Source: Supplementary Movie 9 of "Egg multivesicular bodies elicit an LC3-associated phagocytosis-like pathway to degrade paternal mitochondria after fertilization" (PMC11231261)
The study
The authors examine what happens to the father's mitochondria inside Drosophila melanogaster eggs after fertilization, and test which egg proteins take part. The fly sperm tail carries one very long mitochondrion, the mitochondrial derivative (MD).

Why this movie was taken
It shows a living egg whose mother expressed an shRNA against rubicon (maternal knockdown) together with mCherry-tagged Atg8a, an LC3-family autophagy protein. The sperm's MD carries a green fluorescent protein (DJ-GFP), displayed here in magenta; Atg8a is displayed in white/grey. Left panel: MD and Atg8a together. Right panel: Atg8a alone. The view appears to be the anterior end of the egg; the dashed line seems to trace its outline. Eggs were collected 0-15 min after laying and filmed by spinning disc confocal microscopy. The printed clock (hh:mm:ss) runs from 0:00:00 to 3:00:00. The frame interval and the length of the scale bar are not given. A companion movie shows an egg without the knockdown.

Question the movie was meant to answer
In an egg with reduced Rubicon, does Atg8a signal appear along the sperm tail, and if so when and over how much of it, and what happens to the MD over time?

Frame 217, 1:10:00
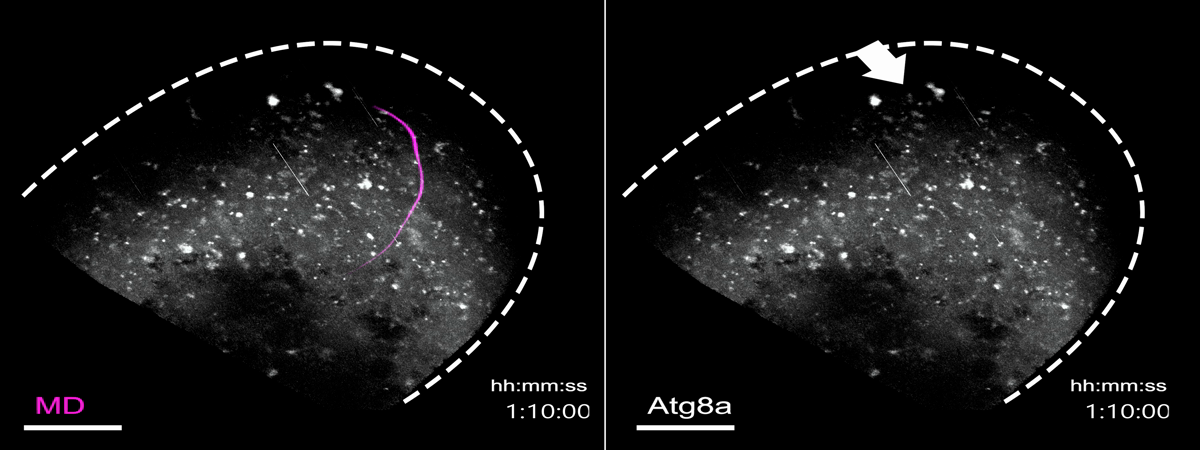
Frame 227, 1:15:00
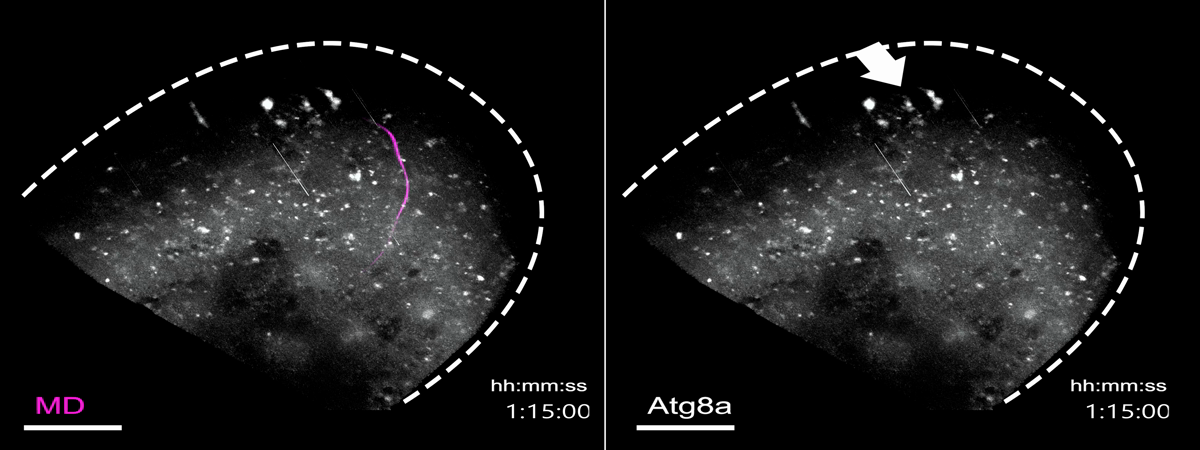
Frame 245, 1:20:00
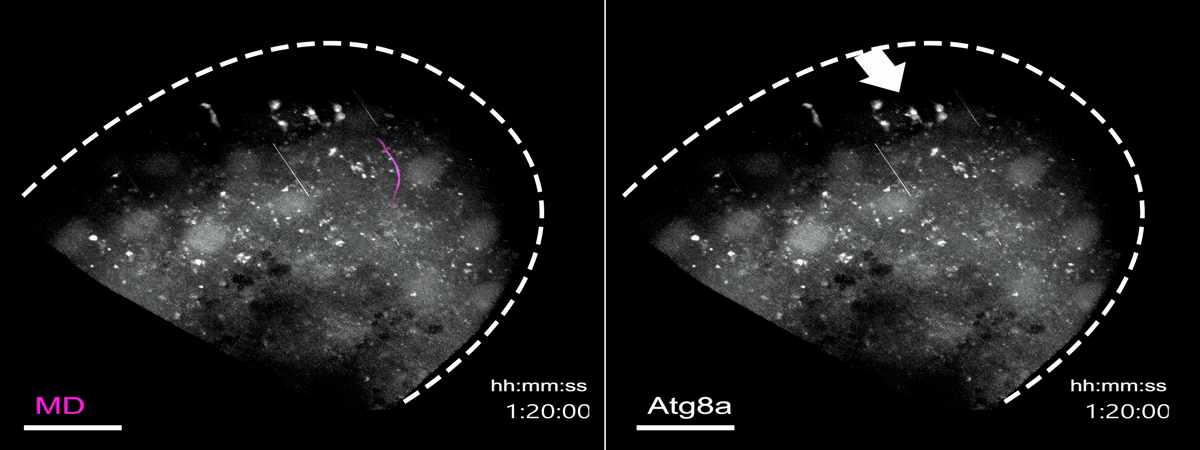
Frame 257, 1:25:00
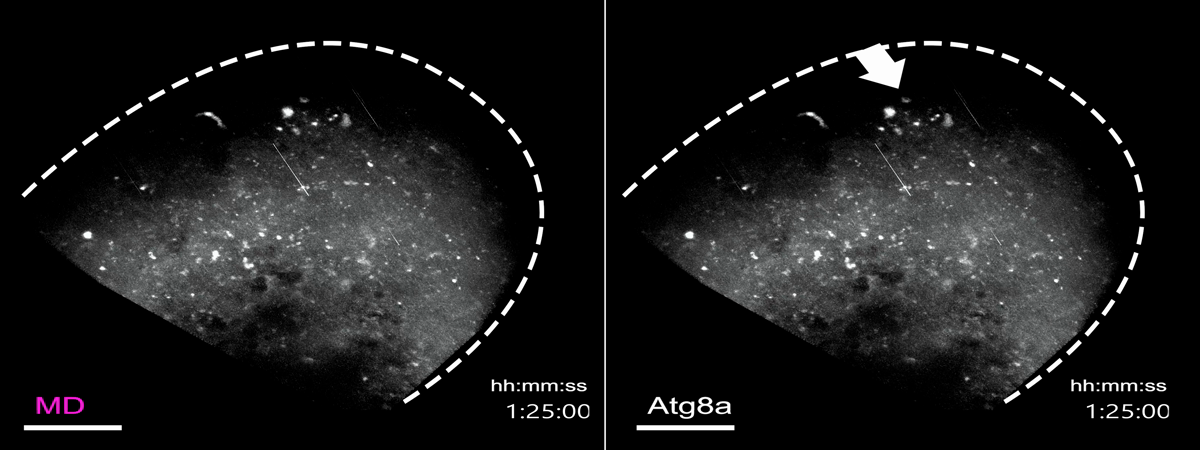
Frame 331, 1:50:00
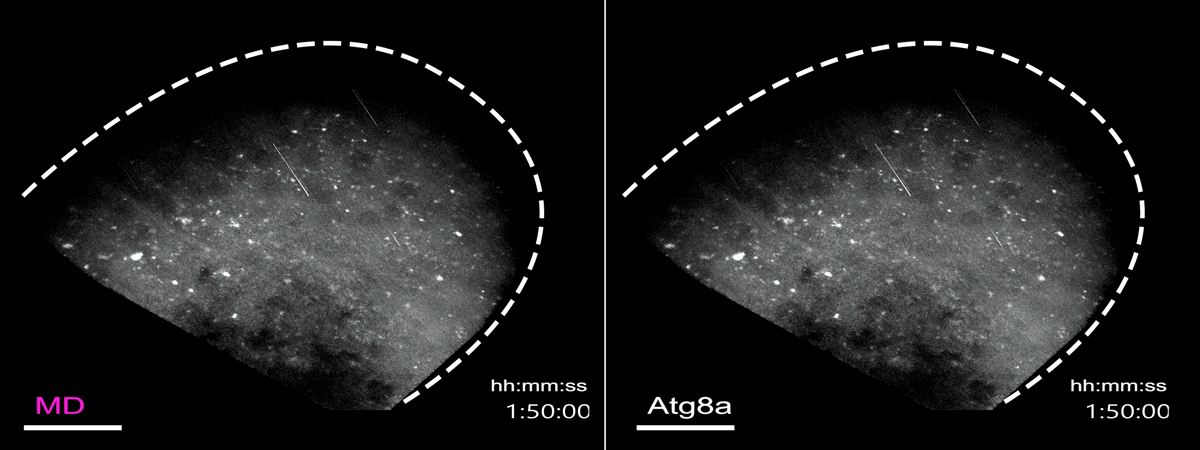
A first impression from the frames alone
Soft Atg8a clouds come and go together across the egg. Seen: soft clouds emerge at 1:15, are clear at 1:20, gone at 1:25, numerous and evenly spaced at 1:30, gone at 1:35 and 1:40, drawn out at 1:45 and gone at 1:50. Known: early fly nuclear cycles are synchronous and take about ten minutes, and Atg8a has a reported nuclear role in flies. Inference: Atg8a, or free mCherry cleaved from it, may enter nuclei or spindle regions once per cycle. The companion egg also has such clouds, so Rubicon loss is not required. Sampling every five minutes can alias the true period.

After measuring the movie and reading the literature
Atg8a clouds come and go across fly eggs
In two of three filmed fly eggs carrying a fluorescent autophagy protein, soft patches of it appeared across the egg together, vanished and returned, most likely marking the regions of dividing nuclei, although no nuclear marker was filmed.

What decides the cause is missing: there is no nuclear or spindle marker, no mCherry-only egg and no fast sampling. What can be said is what is seen.

In the Rubicon-knockdown egg (Movie 9), diffuse mCherry-Atg8a gathers into soft clouds across the view at 1:20, is even again at 1:25, gathers again at 1:30 and is even at 1:35. At the cloud positions the centre is 1.95 and 1.60 times its surroundings, and about 1.0-1.1 times at all other times tested. A detector finds 10 and 14 clouds against a background of 0-5. Faint patches at 1:15 and a weaker, longer-shaped round at 1:45 are visible by eye but do not exceed that background. Gain, focus and bleed-through are unlikely because tissue brightness drifts smoothly and the magenta display shows no excess.

The behaviour is not unique to the knockdown. The control egg in Movie 8 has clear rounds at 0:55 and 1:05 (12 and 11 clouds, background mostly 0-5) and a faint one at 1:15. Movie 7 shows no convincing round but is a poor test. So 2 of 3 Atg8a eggs show it.

The best reading is the synchronous nuclear cycle of the early fly embryo. Rounds are 10 min apart, clouds are roughly 7-8 um wide, and in Movie 9 spacing tightens by 1.34-1.39 times, near the 1.41 expected for doubling. But numbers rise only 1.4-fold automatically (1.67 by hand), and do not rise in Movie 8. Puncta are scarcer inside clouds, yet the 1:20 positions are also poor in puncta at cloud-free 1:40, so exclusion of organelles is only suggested. A period of 8.4-9.8 min fits both eggs, if the faint rounds are accepted and shorter aliased periods are set aside.

Whether the protein fills nuclei in interphase or spindle regions in mitosis is open. I lean to mitosis, because some clouds are lens-shaped and because free tubulin and cell-cycle proteins are known to concentrate there in such embryos (PMC6261614). Atg8a has nuclear partners in fly fat body (PMC7262597), so a specific role is possible but untested. 'First deep, then near the surface' is not shown.

The paper does not mention the clouds in the parts read, and Supplementary Fig. 7 prints only cloud-free times. Searches found no report for Atg8a. It is probably a new example of a familiar behaviour, with a practical warning: diffuse Atg8a signal in cleaving eggs changes between time points.

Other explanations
1. Interphase entry into nuclei, passive or through nuclear partners. For: Atg8a has nuclear partners in flies (PMC7262597). Against: clouds absent at most time points; late dark ovals might be excluding nuclei, unproven. About 20%.
2. Specific binding of Atg8a to spindle or spindle matrix. For: lens shapes. Against: diffuse filling without fibres or poles at this resolution. About 10%.
3. Organelle-free cytoplasm gathered periodically, not nuclei themselves. For: soft edges, fewer puncta inside at cloud times. Against: the same places were also poor in puncta at 1:40. About 10%.
4. Focus change, contraction or streaming. Against: discrete spaced clouds, smooth tissue median, sharp puncta. About 3%.
5. Display, bleed-through or splicing artefact. Against: both panels in register, two eggs, no magenta excess. About 2%.
6. Rubicon loss as a requirement: contradicted by Movie 8, one egg.

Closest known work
Nearest opened: PMC6261614 (passages). Same: diffuse enrichment of Cyclin B, Ran and free tubulin in nuclear/spindle regions at mitosis in living fly syncytial embryos. Differs: not Atg8a or mCherry alone. Left as new: only that mCherry-Atg8a shows comparable clouds, if they are nuclear at all.
PMC7262597 (passages). Same: nuclear interactions of fly Atg8a. Differs: fat body, no cell-cycle behaviour in passages read.
PMC8386632 (summary only): commentary on that role.
PMC6456670 (not opened): germline mCherry-Atg8a reporter.
PMC4331435 (not opened): ER changes in syncytial mitosis.
Searches match titles and abstracts only, so a passing mention or figure elsewhere could be missed.

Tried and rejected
Two early blob counters failed to separate cloud from cloud-free frames because yolk, edges and the arrow dominated. The final detector finds the strong rounds but misses faint ones seen by eye. Organelle exclusion was weakened by depletion at 1:40. Number doubling was not upheld in Movie 8. Printed scale bar rejected as a standard. Cell-cycle phase and exact period cannot be assigned at 5 min sampling.

